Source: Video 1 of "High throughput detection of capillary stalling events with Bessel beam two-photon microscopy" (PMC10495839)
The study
The authors use a home-built Bessel beam two-photon microscope to film blood flow through many cortical capillaries at once in head-fixed mice with a crystal skull window, and develop a semi-automated analysis of capillary flow.

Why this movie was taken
It is a representative time series of the raw data used for the flow analysis. The blood plasma is labelled by an injected fluorescent dextran (FITC or Texas Red; which one is not stated for this movie) and shown in grey. Blood cells, mostly red cells, exclude the dye and appear as dark shadows inside the vessels. Each frame is one Bessel scan projecting a volume of about 713 x 713 x 120 µm into a single 512 x 512 pixel image, so vessels at different depths overlap. Acquisition was at 0.57 Hz (about 1.75 s per frame); the file has 61 frames, with no clock printed, and it is not stated whether every frame is kept. Scale bar 100 µm. Mouse age and genotype are not stated for this movie; no stroke is mentioned for it.

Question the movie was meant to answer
How do the dark shadows in individual capillaries behave from one frame to the next, and is this the same across capillaries and over time?

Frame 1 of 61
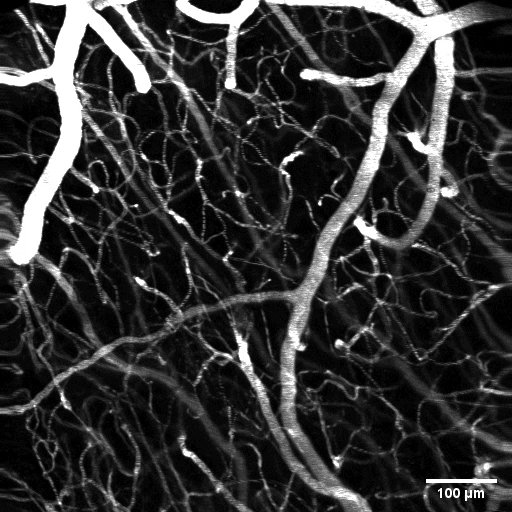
This is the blood supply of the cortex in a living mouse: wide surface vessels connect through penetrating branches to a mesh of capillaries barely wider than a red cell. Blood cells squeeze through these in near single file, separated by plasma, while the capillary wall exchanges oxygen, nutrients and waste with nearby neurons and glia. The injected dextran fills only plasma, so each cell passes as a dark gap. In other cortical imaging, capillary red cells typically travel at a fraction of a millimetre to a few millimetres per second; at 1.75 s per frame a flowing capillary should therefore show a new set of cells each time, whereas a lodged cell would keep its shadow in place. The movie tests which capillaries do which, and for how long.

At this moment the network is well filled with labelled plasma. Many capillaries are beaded with alternating plasma and cell shadows, so they are carrying blood cells, while the wide vessels look nearly uniform or finely streaked because many cells overlap in them, probably moving between scan lines. Some short segments are evenly bright, perhaps plasma-rich or running vertically through the projected depth. A single frame cannot separate flowing from stalled cells, nor reliably arterioles from venules.

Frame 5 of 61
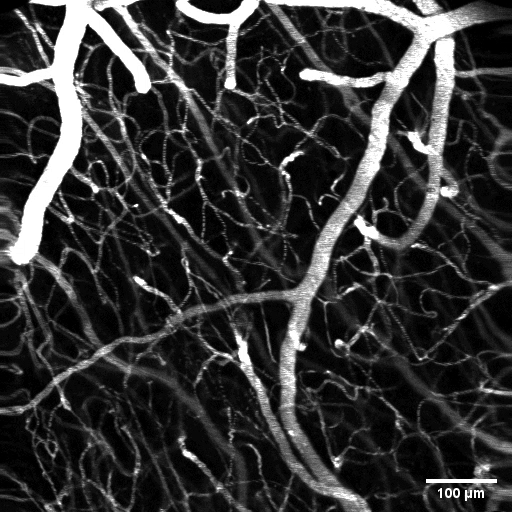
Blood cells keep streaming through most of the capillary bed. Over about 7 s, if every frame was kept, the vessel paths and calibres look unchanged, but the shadows inside many capillaries are rearranged from one frame to the next. That fits flow fast enough to replace the cells between scans, so an individual shadow cannot be followed or given a direction. A few thin segments, such as the small arched capillary beside the long surface vessel, go from patchy to more continuously plasma-filled. The mix of cells and plasma entering a branch therefore varies, probably because cells divide unevenly at upstream junctions.

One short capillary below the side branch does not join in: a bright pocket of plasma roughly 10 µm long sits at the same place in all five scans. Plasma trapped against a lodged cell would look like this, so it is a candidate stall, though a fixed vertical bend could also stay bright.

The curved wide vessel has a small dark spot near its wall and a ring-like mark farther along that stay in place while the surrounding texture flickers. These could be leukocytes adhering to the wall, or something fixed above the vessel that blocks light.

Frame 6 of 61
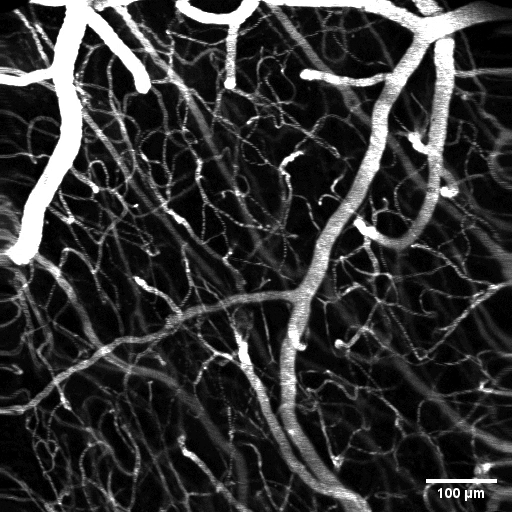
Cells continue to be replaced between scans in most of the capillaries that can be read. In the fine branches around the curved surface vessel, the beading has a new arrangement on an unchanged path, and the capillary leading from the short bright segment left of the long vessel now carries a different mix of plasma gaps and cell shadows. No wide vessel visibly dilates or constricts, so this is probably ordinary variation in how cells enter each branch. A few short hooked segments stay evenly bright, which fits a plasma-rich or vertical stretch better than a lodged cell.

The wall spot and ring-like mark in the curved vessel are still in place while the streaks around them change, so neither is a freely flowing cell. Some faint deeper segments, such as the patch just below the side branch, dim or sharpen, but slight tissue movement in depth could do this without any change in perfusion.

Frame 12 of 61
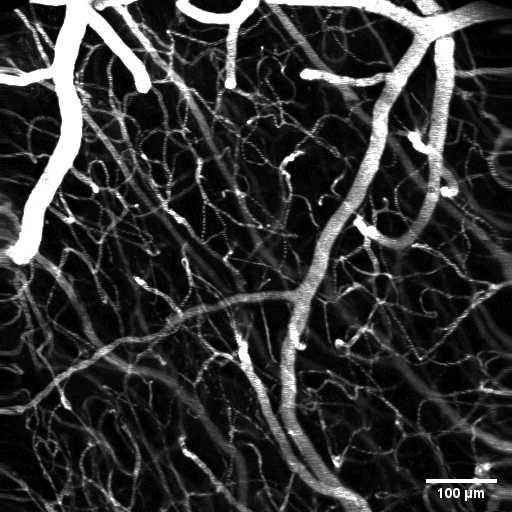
Most of the capillary bed keeps exchanging its blood cells over this roughly 10 s, if every frame was kept, with no progressive change in any vessel's calibre. The fine capillary beside the oblique deep vessel stays beaded while its neighbours change their mix of plasma and shadow, so a steady supply of spaced cells is probably passing through it. Because each scan is built line by line, the spacing of its beads reflects cell speed as well as cell spacing.

One thin capillary that drops toward the long side branch alternates between two appearances, as it already did in the first scans: a single line of cells and plasma, or two bright arms around a dark gap, as in the last two scans. The side arm always returns at the same place, so the gap is more likely tissue inside a tiny loop or coil, some 10 to 15 µm long, than a lodged cell. The arm probably vanishes when cells rather than plasma fill it.

The short capillary below the side branch still holds its bright plasma pocket, in place since the first scan about 19 s ago, while its neighbours renew their contents. Flow there has probably stalled. The ring-like mark in the curved vessel persists.

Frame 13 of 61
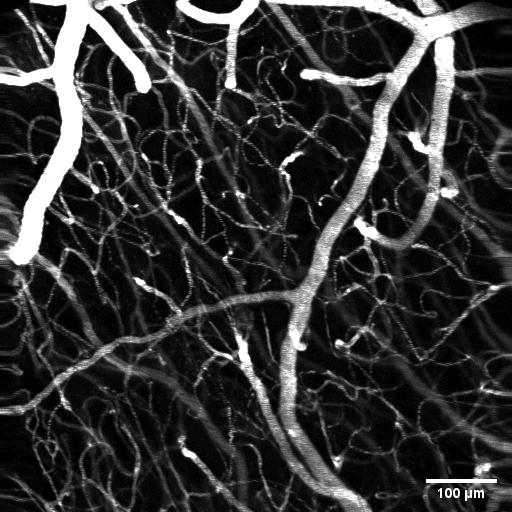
The capillary that drops toward the long side branch has gone back to a single beaded line. Within one scan, about 1.75 s if every frame was kept, the side arm that closed off the dark gap lost its plasma, while short alternating cell shadows and plasma gaps continue along the main line on an unchanged path. Cells are therefore passing, and nothing is lodged across this stretch. A tiny loop or coil still fits, because one arm can fill with cells and lose its plasma signal while the other carries a mixture; a leukocyte that squeezed through and left would not explain why the arm keeps coming and going at one place.

The short capillary below the side branch contrasts with this: its plasma pocket has not moved. Elsewhere, capillaries around the side branch again exchange their mix of cells and plasma, with no clear change in calibre. The ring-like mark in the curved vessel is still in place.

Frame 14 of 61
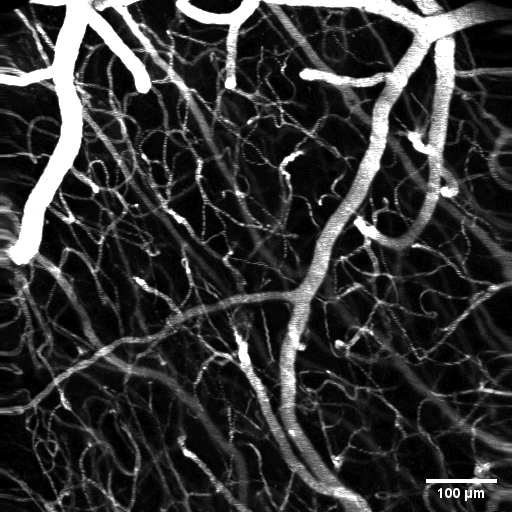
Blood cells keep being replaced throughout the readable capillaries, while the vessel paths and calibres hold. Below the short plasma-rich segment left of the long vessel, the fine branch was nearly continuous plasma one scan ago and is now broken by cell shadows. Its supply of cells is therefore intermittent, probably because an upstream junction divides them unevenly.

The capillary dropping toward the long side branch has its side arm back, again outlining a small dark gap at the same place. A fixed loop or coil whose side arm alternates between plasma and cells explains this; one lodged cell would not explain the single beaded line between.

The short capillary below the side branch still holds its plasma pocket, now fixed for about 23 s, while the vessels around it renew their contents.

In the curved vessel, the ring-like mark and the dark wall spot are both in place. The spot is fainter against the flow texture in this scan, but nothing indicates that a cell was released.

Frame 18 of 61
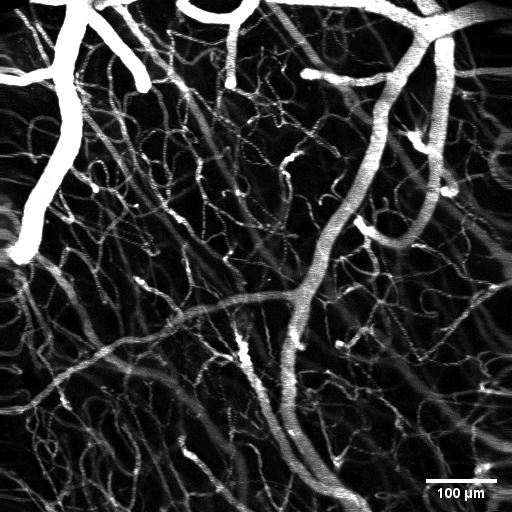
The short capillary below the side branch starts to renew its contents again. Its plasma pocket, fixed since the first scan, is present three scans ago and gone in the next, and a dimmer, changing pattern now fills the stretch. A stall that lasted at least 25 s, if every frame was kept, and then cleared within one scan is the likeliest reading, with plasma trapped beside a lodged cell; the plug itself cannot be identified. In other two-photon work on mouse cortex, spontaneous capillary stalls occur in healthy animals and lower the oxygen inside the capillary (PMC12340613).

Elsewhere the capillaries keep replacing their blood cells. The capillary dropping toward the long side branch loses its side arm again and now carries nearly continuous plasma in a single line. One hooked capillary left of the long vessel loses most of the plasma signal in its curved stretch for one scan, then refills; closely packed cells passing through would explain this without showing that flow stopped.

In the curved vessel, the wall spot and ring-like mark hold their positions. An adherent leukocyte and a fixed obstruction above the vessel both remain possible.

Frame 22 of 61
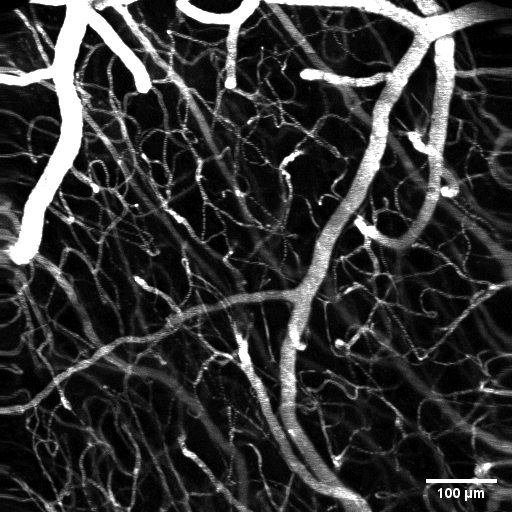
Blood cells continue to be replaced in the readable capillaries, with vessel paths and calibres unchanged. The capillary dropping toward the long side branch runs as a single line for several scans and now shows its side arm and small dark gap again, at the same place. Its return after clearing argues against a single lodged cell and for a tiny loop or coil whose side arm is visible only when plasma fills it.

Near the top of the long vessel, the thin capillary above its short side arm changes character. Its last stretch, broken by cell shadows until two scans ago, is now a continuous bright line of plasma and looks almost the same in both scans, while the beaded stretch leading to it keeps changing. A passing plasma-rich run or a stall could both begin this way.

Elsewhere the supply stays uneven: the hooked capillary left of the long vessel fades and refills, so it does not look permanently blocked.

In the curved vessel, the dark wall spot and ring-like mark keep their positions in every scan across these 7 s (if every frame was kept). A freely flowing or visibly rolling cell is unlikely, but a firmly adherent leukocyte and a fixed obstruction still look alike.

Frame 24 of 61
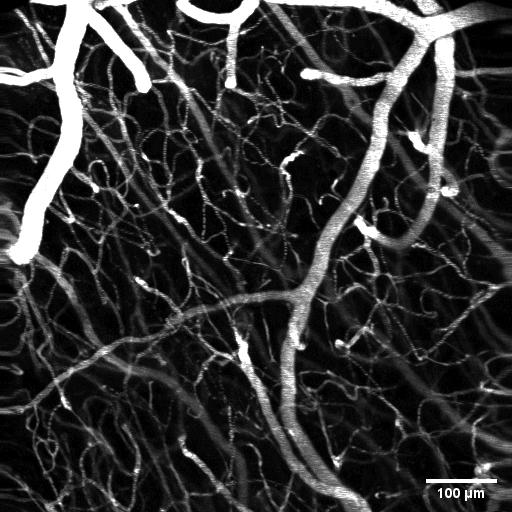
The thin capillary above the short side arm, near the top of the long vessel, holds the same bright plasma line for a fourth scan, although the beaded capillary leading to it and most neighbours are rearranged each time. Plasma trapped in a stalled stretch of about 25 µm fits best; a steady run of cell-free plasma would look alike.

Other single capillaries keep switching between plasma-rich and cell-rich contents within one or two scans, about 3.5 s here if every frame was kept. In the network just left of where the side branch joins the long vessel, a very thin capillary that I could barely trace before now appears as a continuous plasma line. A plasma-rich stretch following a tightly packed group of cells would explain this, although a slight depth shift might reveal it too. The arched capillary below the curved vessel does the reverse: its bright plasma patch gives way to a dimmer, more even filling. The hooked capillary loses signal, then only part of it refills.

The capillary dropping toward the side branch keeps its side arm and small gap in place while cell shadows change along its main arm, which strengthens the case for a fixed loop or coil. The wall spot and ring-like mark stay put.

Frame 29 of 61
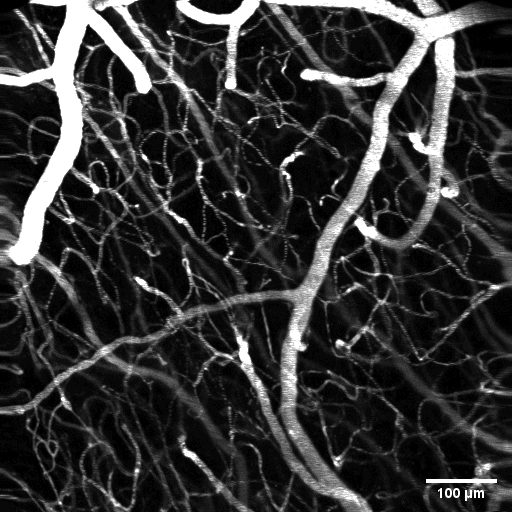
The thin capillary near the top of the long vessel renews its contents again. Its plasma line stayed nearly unchanged for eight scans, about 12 to 16 s if every frame was kept, and now cell shadows break it up. The abrupt start and end of a constant filling, while the capillary leading to it kept changing, make a temporary stall the likeliest reading, although steady cell-free plasma cannot be excluded.

A different change begins below the left part of the side branch, where a branch beaded in every earlier scan, and the small mesh it joins, carry almost pure plasma in the last two scans. Cells have stopped entering, perhaps because a cell lodged upstream holds others back, or because they are all taking another branch.

Elsewhere blood cells keep passing. The thin capillary left of the side-branch junction, a nearly continuous plasma line five scans ago, is now broken into dashes along the same path. The fine capillary beside the oblique deep vessel stays beaded in every scan.

The capillary dropping toward the side branch dims its side arm for one scan and then shows its gap again, in place, which fits a tiny loop or coil. The ring-like mark and the wall spot both persist. Calibres hold.

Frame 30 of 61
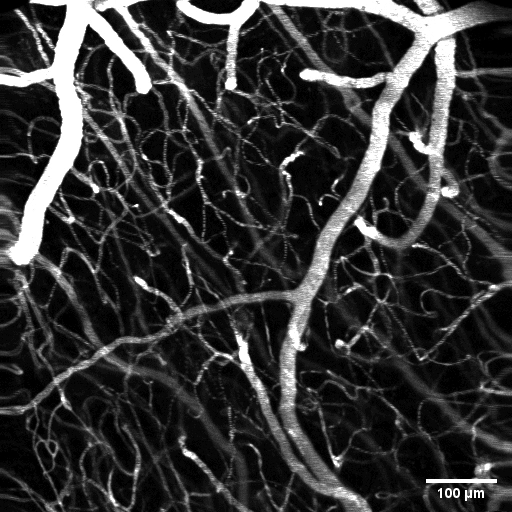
Blood cells are again replaced within a single scan, and the capillary dropping toward the side branch shows it clearly. Its side arm, bright in the last two scans, has lost most of its plasma, so the stretch looks like a single line of short cell shadows and plasma. No cell stayed lodged there, and the repeated switching still fits a tiny loop or coil whose side arm fills with cells from time to time.

Below the side branch, the formerly beaded branch and the mesh it joins remain almost free of cell shadows for a third scan. Plasma still fills them, so the vessels are open, but this alone does not show whether the plasma is moving.

Left of the long vessel, the hooked capillary keeps its bright curved end while its upper stretch dims, probably reflecting a different mix of cells and plasma.

In the curved vessel, the ring-like mark and the wall spot stay at their positions, so neither has been released. Vessel calibres hold.

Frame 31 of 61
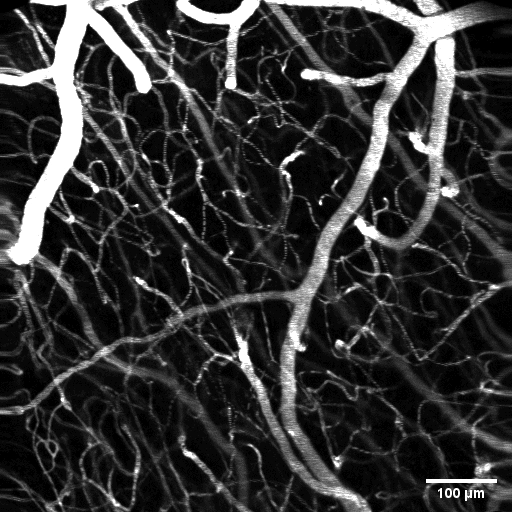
Blood cells are again exchanged within one scan (about 1.75 s if every frame was kept), and two capillaries inside the bend of the curved vessel change in opposite ways. The small hooked one, dim in the last scan, now holds bright, nearly continuous plasma, while the arched one beside it goes from fairly even filling to a row of separate cell shadows. Opposite changes in neighbours fit different mixtures of cells and plasma entering each branch better than tissue movement alone, although a small depth shift may add to the hook's brightness.

The capillary dropping toward the side branch has its side arm and small gap back, in the same place, one scan after appearing as a single line, which again fits a fixed loop or coil. The branch and mesh below the side branch still carry plasma with almost no cells.

In the curved vessel, the wall spot and ring-like mark are both at their old positions, so neither has been released. Vessel calibres hold.

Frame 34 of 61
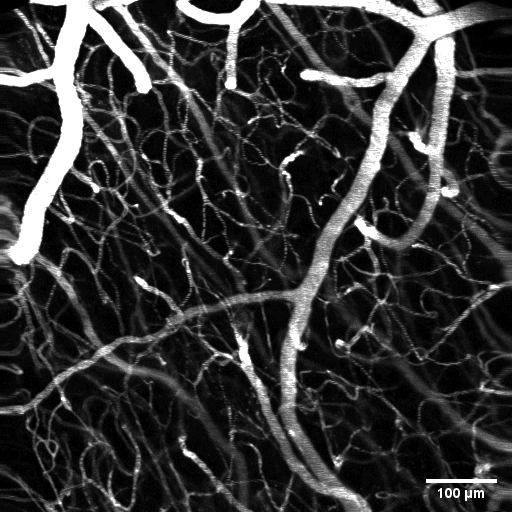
Blood cells keep passing through most of the capillary bed over about 5 s, if every frame was kept, but the branch and mesh below the side branch do not receive them. The mesh looks virtually the same in every scan since the change, about 9 s of nearly pure plasma, while a beaded capillary close by changes each time. Either plasma is held there behind an upstream plug, or it trickles through after its cells have been diverted; plasma without cells cannot show which.

The capillary dropping toward the long side branch keeps its side arm and small gap in place throughout, while the stretch just below goes from fairly continuous plasma to a row of short cell shadows. Cells are therefore getting past, which fits a tiny loop or coil better than a plug.

Inside the bend of the curved vessel, the small hooked capillary has lost most of its bright plasma filling. Tightly packed cells may have replaced a plasma-rich stretch, but a depth shift could also dim it. The vertical capillary beside the oblique deep vessel stays beaded in each scan, so its cell supply still looks steadier. No vessel shows a sustained change in calibre.

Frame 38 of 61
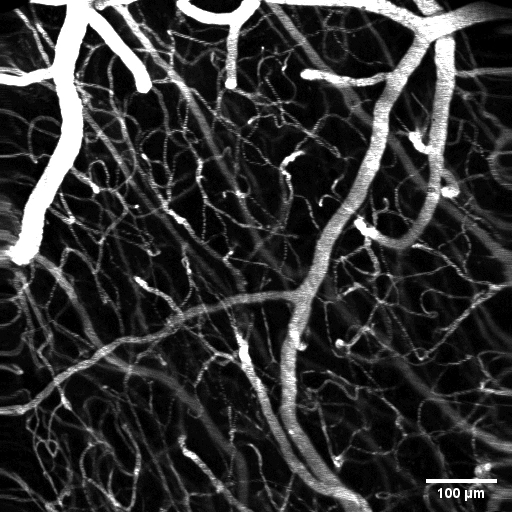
Two groups of capillaries near the side branch depart from the usual scan-to-scan exchange over these roughly 7 s, if every frame was kept. The branch and mesh farther along and below it still hold mostly plasma with very few cells, though the lower arm of the mesh now begins to change again. A thin branch leaving the capillary that drops toward the side branch does the opposite: it loses most of its plasma signal and stays dim for all five scans, having dimmed for only a scan or two at a time before. Closely packed cells moving slowly or briefly stalled would explain this, but a longer train of flowing cells could look alike.

Elsewhere blood cells keep being replaced. The thin arc just left of the long vessel goes from fairly continuous plasma to dashes separated by cell shadows. The neighbouring hooked capillary regains plasma along its upper stretch, then dims there. Inside the bend, the small arched capillary is now dimmer and more broken.

The ring-like mark and wall spot in the curved vessel stay fixed in every scan. A faint dark mark also keeps its place in the deeper oblique vessel left of the long vessel; an adherent cell, or a structure above casting a shadow, could produce it. Calibres hold.

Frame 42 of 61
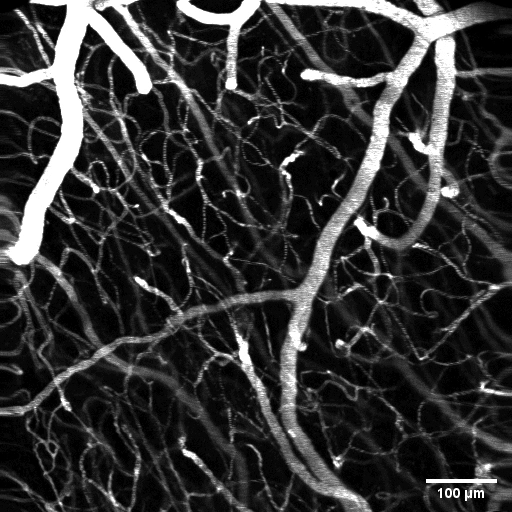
Blood cells keep being replaced from scan to scan over these roughly 7 s (if every frame was kept), and neighbouring capillaries again change independently. The thin branch that had stayed dim beside the loop-bearing capillary refills with bright plasma in the first of these scans, so whatever slowed or packed its cells has passed. The branch and mesh below the side branch remain mostly plasma, but occasional cell shadows now interrupt them, so some blood is moving through.

Inside the bend of the curved vessel, the hooked and arched capillaries gain bright plasma in patches, most clearly in the later scans, while the thin capillary between the long vessel and the deep oblique one stays broken into dashes by cell shadows whose arrangement changes. A short stretch near the lower right margin brightens in the later scans; a plasma-rich run or a slight depth shift could do this, and neither indicates a stall.

In the curved vessel, the ring-like mark and wall spot keep their places. The faint dark mark in the deep oblique vessel does so in every scan as well, unlike the passing capillary shadows, so each is either adherent or a fixed shadow from above. Calibres hold.

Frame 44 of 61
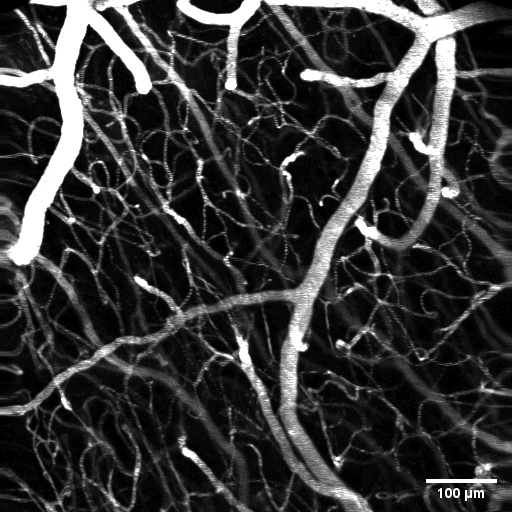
Blood cells again turn over between scans, and the capillary dropping toward the long side branch shows its side arm emptying and refilling within two scans. The arm is bright with plasma at first, dim one scan later as short crosswise cell shadows occupy the stretch, and partly refilled now, with beading below. Cells and plasma therefore still pass, and the arm's return to the same place again fits a tiny loop or coil.

Below the side branch, the plasma-filled branch is broken by a few cell shadows now, so its cell supply is no longer fully shut off, though it remains sparser than in the first half of the movie. The forked capillary nearby goes from patchy to more even plasma filling, probably as the mix of incoming cells changes. The short stretch near the lower right margin, bright for several scans, has dimmed, so that filling was temporary or depth-dependent.

The ring-like mark stays in place, and the long vessel keeps its calibre.

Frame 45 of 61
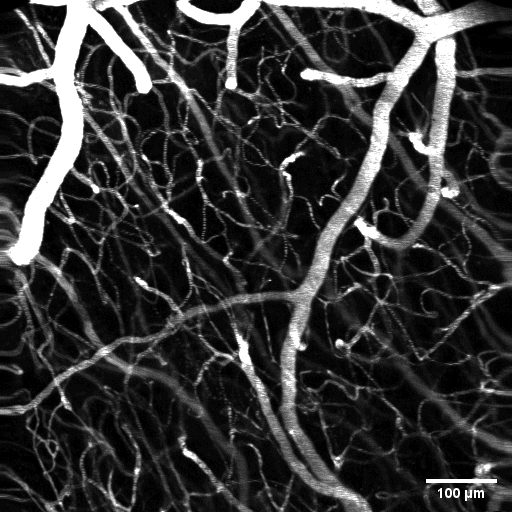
Blood cells are replaced again within this single scan, most clearly in the branches around and below the side branch. The vertical capillary below the fork goes from a fairly continuous plasma run to a row of separate cell shadows. The forked capillary shows finer cross-banding, especially in its lower arm, so spaced cells are probably passing through a stretch that was more plasma-rich. Meanwhile, a thin capillary running beneath the side branch toward the bright vertical vessel becomes easier to trace as a plasma line, though a small depth shift could contribute.

The capillary dropping toward the side branch keeps its side arm partly filled, so its small gap stays visible in place, as expected of a fixed loop or coil. The branch and mesh farther along below the side branch are again nearly plasma-only, with few cells entering.

The long vessel shows no change in calibre.

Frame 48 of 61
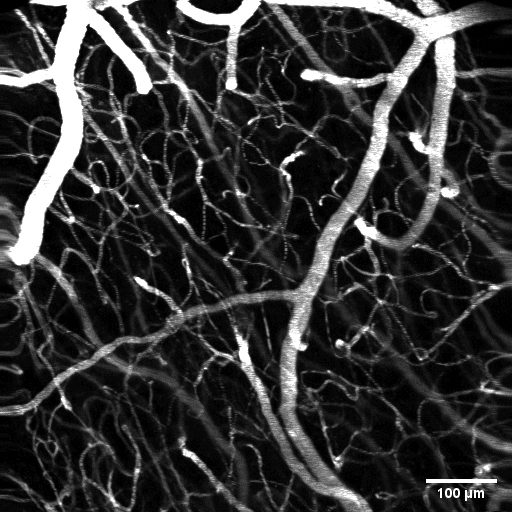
Blood cells keep turning over, and over these roughly 5 s, if every frame was kept, neighbouring capillaries again change in different ways. Inside the bend of the curved vessel, the small arched capillary goes from bright plasma patches to dimmer, more even filling, while the thin capillary along the inner side of the bend becomes easier to follow as a row of spaced cell shadows. Left of the long vessel, one winding branch of the fine network sharpens into dashes as a short arc above it fills with more continuous plasma. Different mixtures of cells entering each branch would explain this, although slight depth shifts could make the faintest segments appear.

Below the side branch, the long plasma-filled branch still carries few cells, but the mesh it joins has become changeable again, with arms dimming and refilling as cells arrive. The partial shut-off is therefore easing rather than spreading.

The capillary dropping toward the side branch shows its side arm in place. The ring-like mark and the faint mark in the deep oblique vessel also stay put, unlike the capillary shadows. No vessel shows a sustained change in calibre.

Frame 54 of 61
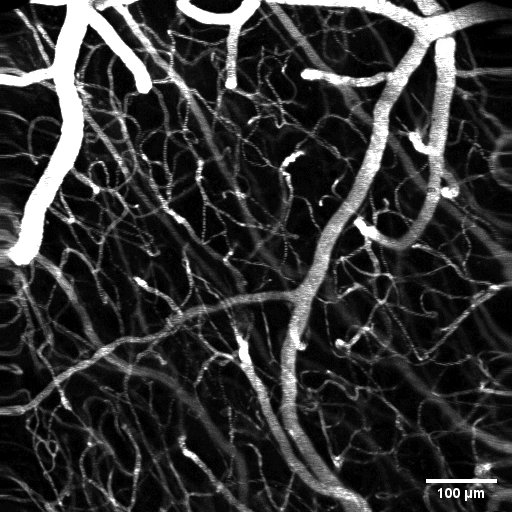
Blood cells have returned to the branch below the left part of the side branch. Nearly cell-free since about the middle of the movie, it is beaded with spaced shadows again in the last several of these scans, so a local loss of cell supply lasting roughly 35 s, if every frame was kept, has reversed. A plug upstream that cleared, or a junction that sent its cells the other way for a time, would both explain it.

Beside the broad, brightest surface vessel, the small arched capillary and two thin vertical capillaries farther away carry spaced cell shadows in every scan, so their supply looks steady, although single cells cannot be matched between scans. The nearby hairpin capillary is more variable: broken into dots at first, it holds more continuous plasma around its turn now, probably from a plasma-rich run.

The capillary dropping toward the long side branch shows its side arm in several of these scans, but the arm is dim now, so the stretch looks more like a single line. A faint connecting capillary fades and returns as deeper vessels change clarity, which favours depth movement over interrupted perfusion.

The ring-like mark in the curved vessel stays fixed. Calibres hold.

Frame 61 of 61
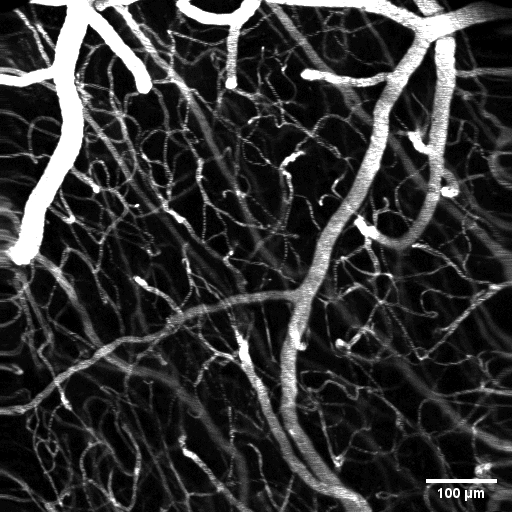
Blood cells keep being replaced through the capillaries to the last scan, about 12 s later if every frame was kept. The hooked capillary left of the long vessel holds a bright plasma run, then becomes more broken by cell shadows along its upper stretch, while the arching branch above it stays finely banded. The branch below the left part of the side branch keeps its restored beading, so its cell supply has stayed back.

Inside the bend of the curved vessel, a thin capillary becomes easier to trace in the later scans. The ring-like mark and the wall spot are still at their places, so neither shows release of an adherent cell.

The capillary dropping toward the side branch shows its side arm again, as a fixed loop or coil would.

Across the movie, most readable capillaries exchange their cells between scans, some steadily beaded and others alternating between plasma-rich and cell-rich filling. A few depart from this for a time: two short stretches hold an unchanged plasma pattern that then clears, most likely temporary stalls, and one branch loses its cells for about half a minute. I see no sustained calibre change.

